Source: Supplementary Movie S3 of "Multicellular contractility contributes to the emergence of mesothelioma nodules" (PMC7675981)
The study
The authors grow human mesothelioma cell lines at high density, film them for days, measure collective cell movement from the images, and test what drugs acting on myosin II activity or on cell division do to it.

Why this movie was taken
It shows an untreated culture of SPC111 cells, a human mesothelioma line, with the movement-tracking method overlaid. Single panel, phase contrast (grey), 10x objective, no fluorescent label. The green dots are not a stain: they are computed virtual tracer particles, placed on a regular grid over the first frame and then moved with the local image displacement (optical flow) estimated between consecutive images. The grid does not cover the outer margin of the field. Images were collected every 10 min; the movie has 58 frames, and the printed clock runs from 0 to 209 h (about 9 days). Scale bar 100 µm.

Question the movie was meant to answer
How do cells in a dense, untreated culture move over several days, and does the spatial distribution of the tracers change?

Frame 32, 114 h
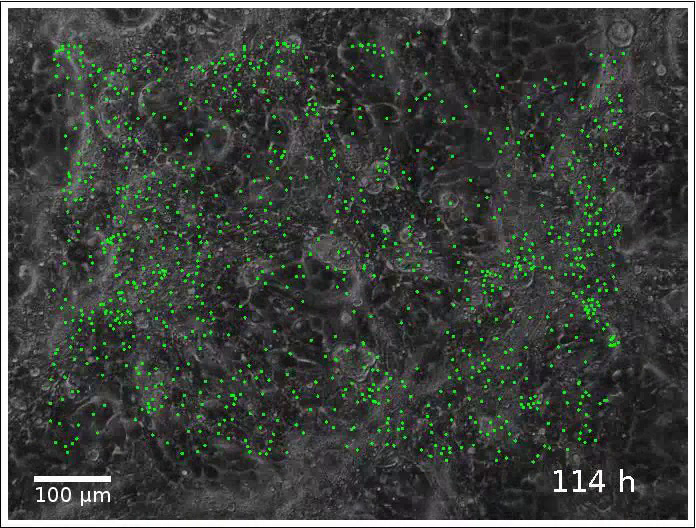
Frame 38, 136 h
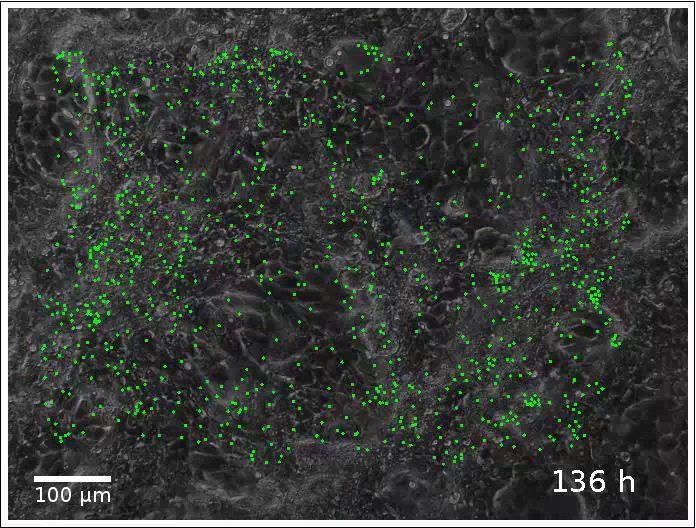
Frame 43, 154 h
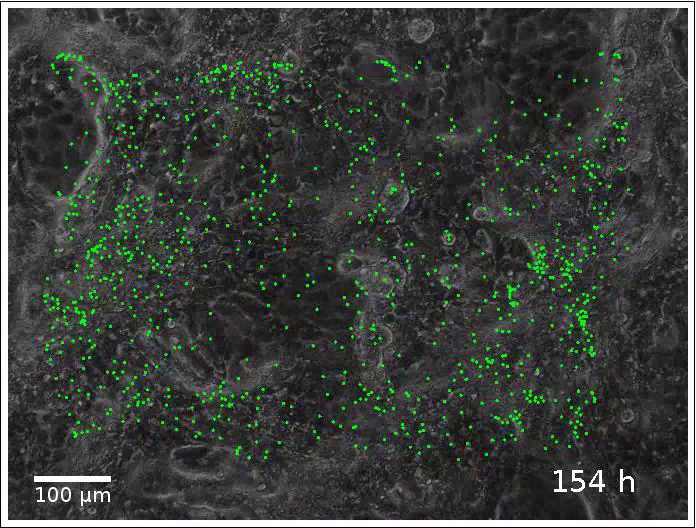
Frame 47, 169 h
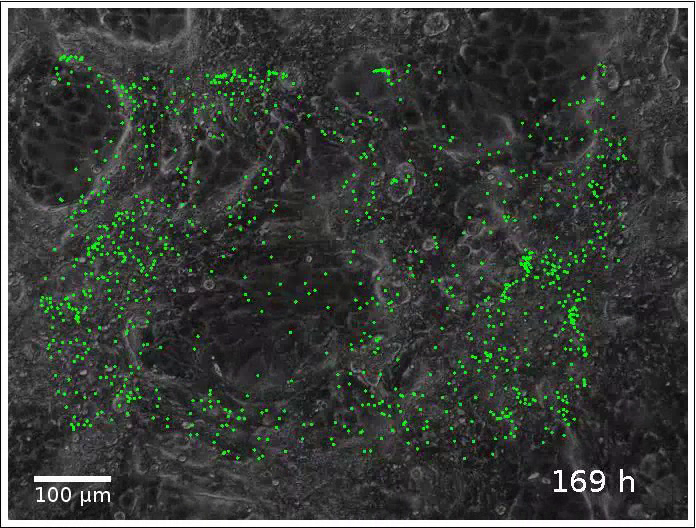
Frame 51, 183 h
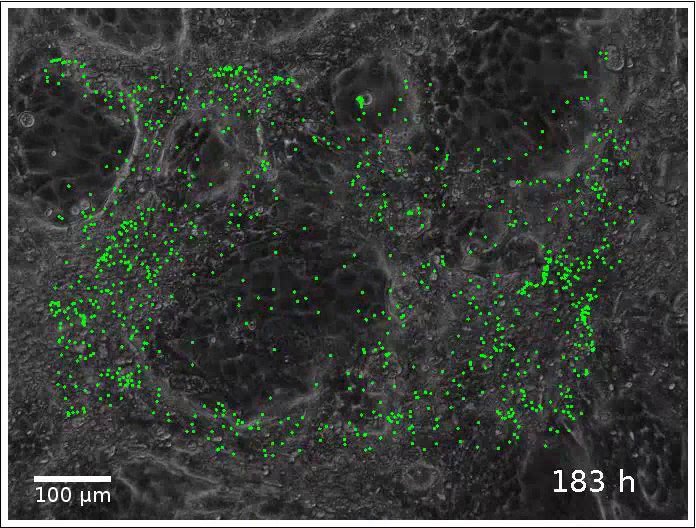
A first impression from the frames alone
The full sheet opens like a dewetting film: round, smooth-rimmed flat domains grow while thick tissue collects in the bands between them. The frames show flat patches becoming round, gaining continuous rims and widening (the largest to about 320 µm), while tracers collect in the bands between them. Bare substrate does not appear; polygonal cells are visible inside the domains. Thin films and some tissues are known to retract in this way under cortical or surface tension. Inference: a thick or upper tissue layer may be withdrawing from a basal monolayer, so that nodules are the leftover bands rather than seeds that grow. Spreading of the flat cells could look the same.

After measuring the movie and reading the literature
Contracting tumour cell sheet opens round windows
In dense mesothelioma cultures, thick cell sheet draws back around round flat windows (5 of 6 large windows measured in two films grew); in one film the flat cells inside move outward with the edge, and the source paper already attributes this clearing to cell contraction.

The finding says that a dense sheet of mesothelioma cells opens like a dewetting film, leaving round flat domains, and that a thick layer may be withdrawing from a basal monolayer.

The tests that would decide the cause (layer count, cutting a rim, following divisions) cannot be run on these films, and my cell count was too noisy. What follows is kinematics and one drug washout.

The opening is real but less general than stated. In S3, 2 of 3 named domains grew and 1 of 3 kept growing: the upper-left one rose nearly fourfold between frames 40 and 58, its rim moving about 1.1 µm/h. The central one reached about 329 µm and stopped by about frame 50; the upper-right did not grow. Domains became rounder overall. Tracer number inside stayed about constant while area rose, so sheet material appears to be carried outward rather than turned into flat cells.

Round domains appear in S1, S2 and S4; growth in S1 by eye and S4 by measurement, but not visibly in S2. In S4, 3 of 3 large domains grew and 0 of 2 small ones did. Under ROCK inhibitor the S4 flat area stayed constant; in the first frame after washout it rose and the edges sharpened, with no such step in S3. This is one event, solidity did not rise with it, and part of the step may be optical. It is consistent with contraction driving the opening and does not prove it.

If a still floor were being uncovered, interior cells should not follow the rim. In S4 outward velocity was 1.03 µm/h just outside, 0.76 at the rim, 0.49 in windows clear of it and 0.20 nearer the centre, with a mirrored mask near zero. An earlier, less selective run showed outward motion without that decline, and S3 interior motion was weak or nil. So co-motion holds for one field, and a basal layer in S3 is not excluded. Active spreading of flat cells also remains possible.

The source paper holds the core: a monolayer between nodules and strands, myosin II driven aggregation, a model of expanding areas with tensed boundaries, and nodules on a basal monolayer read as the excluded cells. Figures 1, 4, 6 and Supplementary Fig S3 show it; Fig 3 and Supplementary Fig S5 I know only by legend. Active dewetting of contractile multilayers is published for smooth muscle cells (PMC10008632).

What is left is small: co-motion in one field, and a two-hole hint about size.

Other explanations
A. Upper layer withdrawing over a stationary basal monolayer (the reader's version), about 20%. For: the paper treats a monolayer, where present, as substrate for aggregating cells; polygonal cells are visible right up to the rim; S3 interior motion is weak. Against: S4 interiors move outward with the rim. One phase plane cannot count layers, random speed (~2 µm/h) exceeds the drift, and cells under the bands are not seen. B. Active spreading or proliferation of the flat cells, about 16%. For: same kinematics. Against: timing of rounding after ROCK-inhibitor washout and, for nodules only, their formation under hydroxyurea; spreading may also need ROCK, so not excluded. C. Sheet cells converting to flat cells at the rim (phenotypes interconvert), about 3%: tracers inside should rise, they do not. D. Drift, focus or tracking artefact as the whole account, about 1%: rims are visible in raw phase outside the tracer grid and the mirrored mask is near zero.

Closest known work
NEAREST OPENED: PMC7675981 (source; figures as listed): same cultures; contraction expands open areas and leaves bands and nodules, with a monolayer remaining in SPC111. Its model has cell-free holes and no domain-level measurement. PMC10008632 (opened in passages): multilayer smooth muscle sheets open contractility-induced holes and retract into 3D clusters, modelled as active dewetting, slowed or blocked by blebbistatin. Same: hole opening, myosin dependence, clusters as the leftover. Differs: substrate is exposed rather than a flat cell layer, and opening is fast and fracture-like; it cites Douezan et al on monolayer dewetting (not opened). PMC13469578 (abstract only): spontaneous holes in MDCK monolayers. LEFT AS NEW: only the outward co-motion of the flat interior (one field, S4) and a two-hole hint that small domains do not grow.

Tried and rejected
Tracer linking to measure interior dilation: links failed inside domains because steps approach the spacing. Blob counts of cells inside domains: 3-14 per 1e4 µm², no stable trend. Mean rim speed over all S3 domains: -1.0 per step, -0.10 long lag, that is, no net outward motion; edge shading and merging make it unreliable, but it also went against the reading; the 1.1 µm/h value is for the upper-left rim only. First velocity run gave no output, repeated as a check. Whole-frame drift test uninformative.

